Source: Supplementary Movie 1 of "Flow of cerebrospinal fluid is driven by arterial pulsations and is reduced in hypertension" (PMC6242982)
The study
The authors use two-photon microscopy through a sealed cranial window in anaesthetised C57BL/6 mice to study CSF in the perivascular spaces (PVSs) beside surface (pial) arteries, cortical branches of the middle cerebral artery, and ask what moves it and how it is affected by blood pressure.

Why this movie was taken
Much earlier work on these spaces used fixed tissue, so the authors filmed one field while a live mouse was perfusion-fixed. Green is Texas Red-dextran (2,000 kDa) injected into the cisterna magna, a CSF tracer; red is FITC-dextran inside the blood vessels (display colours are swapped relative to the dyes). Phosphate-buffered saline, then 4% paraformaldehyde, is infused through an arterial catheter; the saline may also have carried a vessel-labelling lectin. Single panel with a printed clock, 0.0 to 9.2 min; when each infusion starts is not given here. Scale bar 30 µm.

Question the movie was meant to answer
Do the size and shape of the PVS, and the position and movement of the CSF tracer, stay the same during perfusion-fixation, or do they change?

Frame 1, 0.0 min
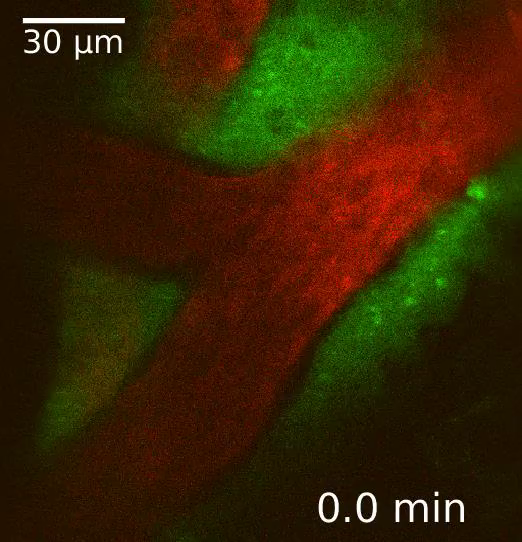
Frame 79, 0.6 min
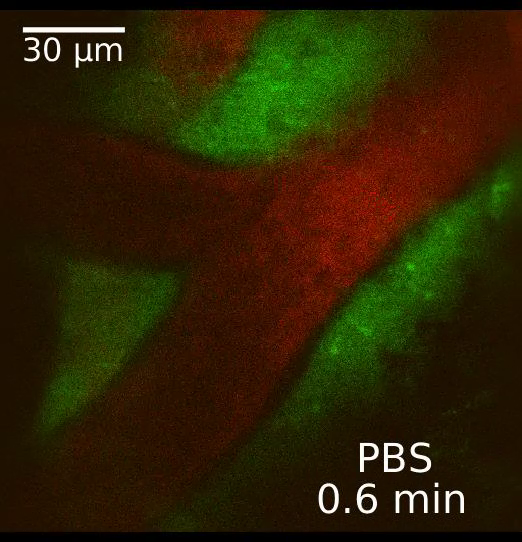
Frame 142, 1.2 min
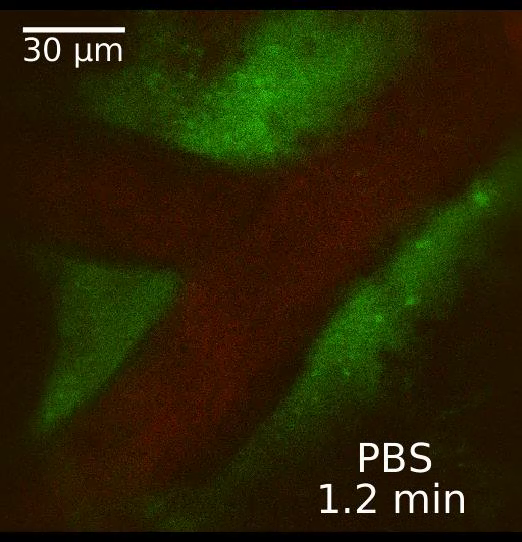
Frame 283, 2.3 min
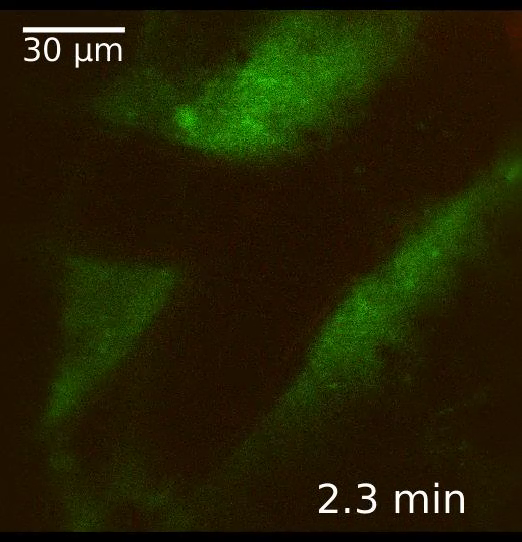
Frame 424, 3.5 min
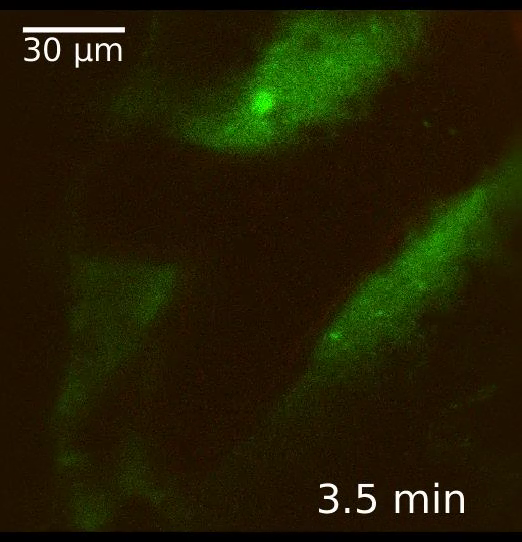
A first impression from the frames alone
CSF reverses direction after blood washout, about one minute apart on the two sides of one artery. Seen in the tracked notes: upper-PVS particles stall and turn trunkward near 1.0 min, while outer-PVS puncta keep moving downstream until about 1.9 min and turn together at 2.0 min. Losing pulsation would be expected to slow CSF, not obviously to reverse it. Inference: the two spaces behave as separate conduits with their own pressure gradients, and without the cardiac drive a residual gradient toward the trunk appears. The late outer turn argues against an instantaneous effect of blood loss.

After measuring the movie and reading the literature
Backflow starts at different times beside one artery
In the one mouse filmed while saline replaced its blood, fluid tracer beside a brain-surface artery turned back toward the parent vessel on one side midway through washout, but on the other side only about a minute later on the movie's clock; why is not known.

What cannot be tested comes first: this is one mouse, one artery, one plane and one perfusion, with no pressure record, and no other movie repeats it. The cause is therefore untested. The timing is clear.

When blood was exchanged for saline, tracer beside the artery turned round, as the authors state. It turned at different times on the two sides. Kymographs show upper strands bending gently back to the trunk at about frames 115-150, while outer strands run downstream and bend together in a sharp V at about 240. With static pattern removed, 6 of 6 upper segments reverse at frames 119-137 and 4 of 4 outer segments at 239-245, with non-overlapping bootstrap ranges. For about 117 frames the sides run oppositely in the same image, which drift cannot produce; drift, tissue shift and a static stripe were checked too. Outer puncta linked through the turn come back; no upper punctum was, so depth is less well excluded there. A third space, the triangle, gave no answer.

Two details of the first reading change. The upper turn falls during washout: vessel signal reaches floor only near frame 161. And the minute is uncertain: Fig. 2g,h carry about one third of the movie clock for matching images. Order and frame gap stand; seconds may not.

Why the delay? The lower branch moved sideways: its outer wall left the outer space by 2.3-3.0 µm by frames 160-190 and its other wall entered the triangle by 2.4 µm. A widening outer space would draw fluid in and postpone backflow, and rough continuity gives the right size. But several measurements speak against it. Outer speed rises rather than falls downstream during widening; the turn is sharp and lags the wall by 50-80 frames; line O1 retreats past the turn; upper-wall measures conflict, one showing about 4 µm encroachment, others almost none. I put wall shift at 35%, level with unequal far-field pressures. 'Separate conduits' fits the paper's non-connecting lobes and later anatomy; 'own pressure gradients' was never measured.

Puncta move below about 1 µm/s, far slower than the microspheres in Movies 2 and 3: they give direction, not bulk CSF speed.

The paper reports backflow but draws it on both sides at once. Nine searches found no staggered reversal; two relevant papers could not be read. What remains as new is one clean case in which the two lobes of a single artery reversed separately.

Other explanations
1. Two separate conduits with different far-field pressure gradients, no role for local wall shift (the first reader's view), about 35%. For: non-connecting lobes in the paper; sharp outer turn along its whole visible length; outer speed not falling downstream. Against: no pressure measured; it does not by itself say why the outer side lags.
2. Release of a local blockage: the aggregate at the outer trunk end rests until about 240, then leaves trunkward, about 12%. For: sharp onset, slow flow just downstream of it. Against: it moved freely at 75-125 and starts together with distal puncta.
3. Depth: layers reversing at different times exposed by a slow plane shift, about 12%. For: single plane; artery outline changes. Against: linked outer puncta turn in place; tissue is still in plane. Not excluded for the upper side, where no punctum was linked across the turn.
4. Near-wall aggregates, not bulk CSF, about 5% as full explanation. For: speeds below about 1 µm/s against r.m.s. traces of roughly 10-60 µm/s in Movies 2-3. Against: whole populations move coherently.
5. Registration or drift: excluded (below 1%) by opposite directions in one frame and static features.

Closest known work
Nearest: PMC6242982 (source, opened in passages): same movie; reports backflow on PBS and two non-connecting lobes. Left as new: that the two sides turn at different times (6 of 6 against 4 of 4 segments, one artery). 
PMC10351203 (opened, passages): pial PVSs are often two mostly disconnected lobes; no perfusion or reversal there. 
PMC7771676 (opened, passages): model in which rigid artery motion complicates PVS flow and a static gradient drives net flow; cardiac-frequency, not a slow shift. 
PMC10390554 (opened, passages): calibre change in spreading depolarisation alters PVS area and CSF flow; no two-sided asynchrony. 
PMC12175363 (opened, passages): reviews CSF influx minutes after stroke with vasoconstriction; influx, not staggered reversal. 
PMC7979157 (opened, passages): backflow fraction in live mice; no perfusion. 
PMC7375109 (tried, not in the open collection, unread). Du 2022 Brain appears only as a citation (unread). 
Eight literature searches plus one final one showed no report of opposite flow on two sides of one artery; the search covers titles and abstracts only.

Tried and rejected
- Block cross-correlation without removing static pattern: zero-peak bias; superseded, signs agree.
- Maximum-gradient upper-wall edges jump between edges; discarded. Half-maximum trunk edges conflict with U3/U4 and are reported, not resolved.
- Erf fits: U1, U2 and O2 unstable; O1 noisy and retreats later than O3/O4.
- Nearest-neighbour linking: few upper tracks, none across the turn.
- Bifurcation triangle as third space: reversal unresolved in both segments.
- Integrated outer tracer includes the printed PBS label; not used.
- Proximal outer crossing near 200 in a check; the earlier run used a wide window and the stuck aggregate.
- A check returned no output; rerun as a check.
- Not run: replication, depth, pressure (no data exist in these movies).

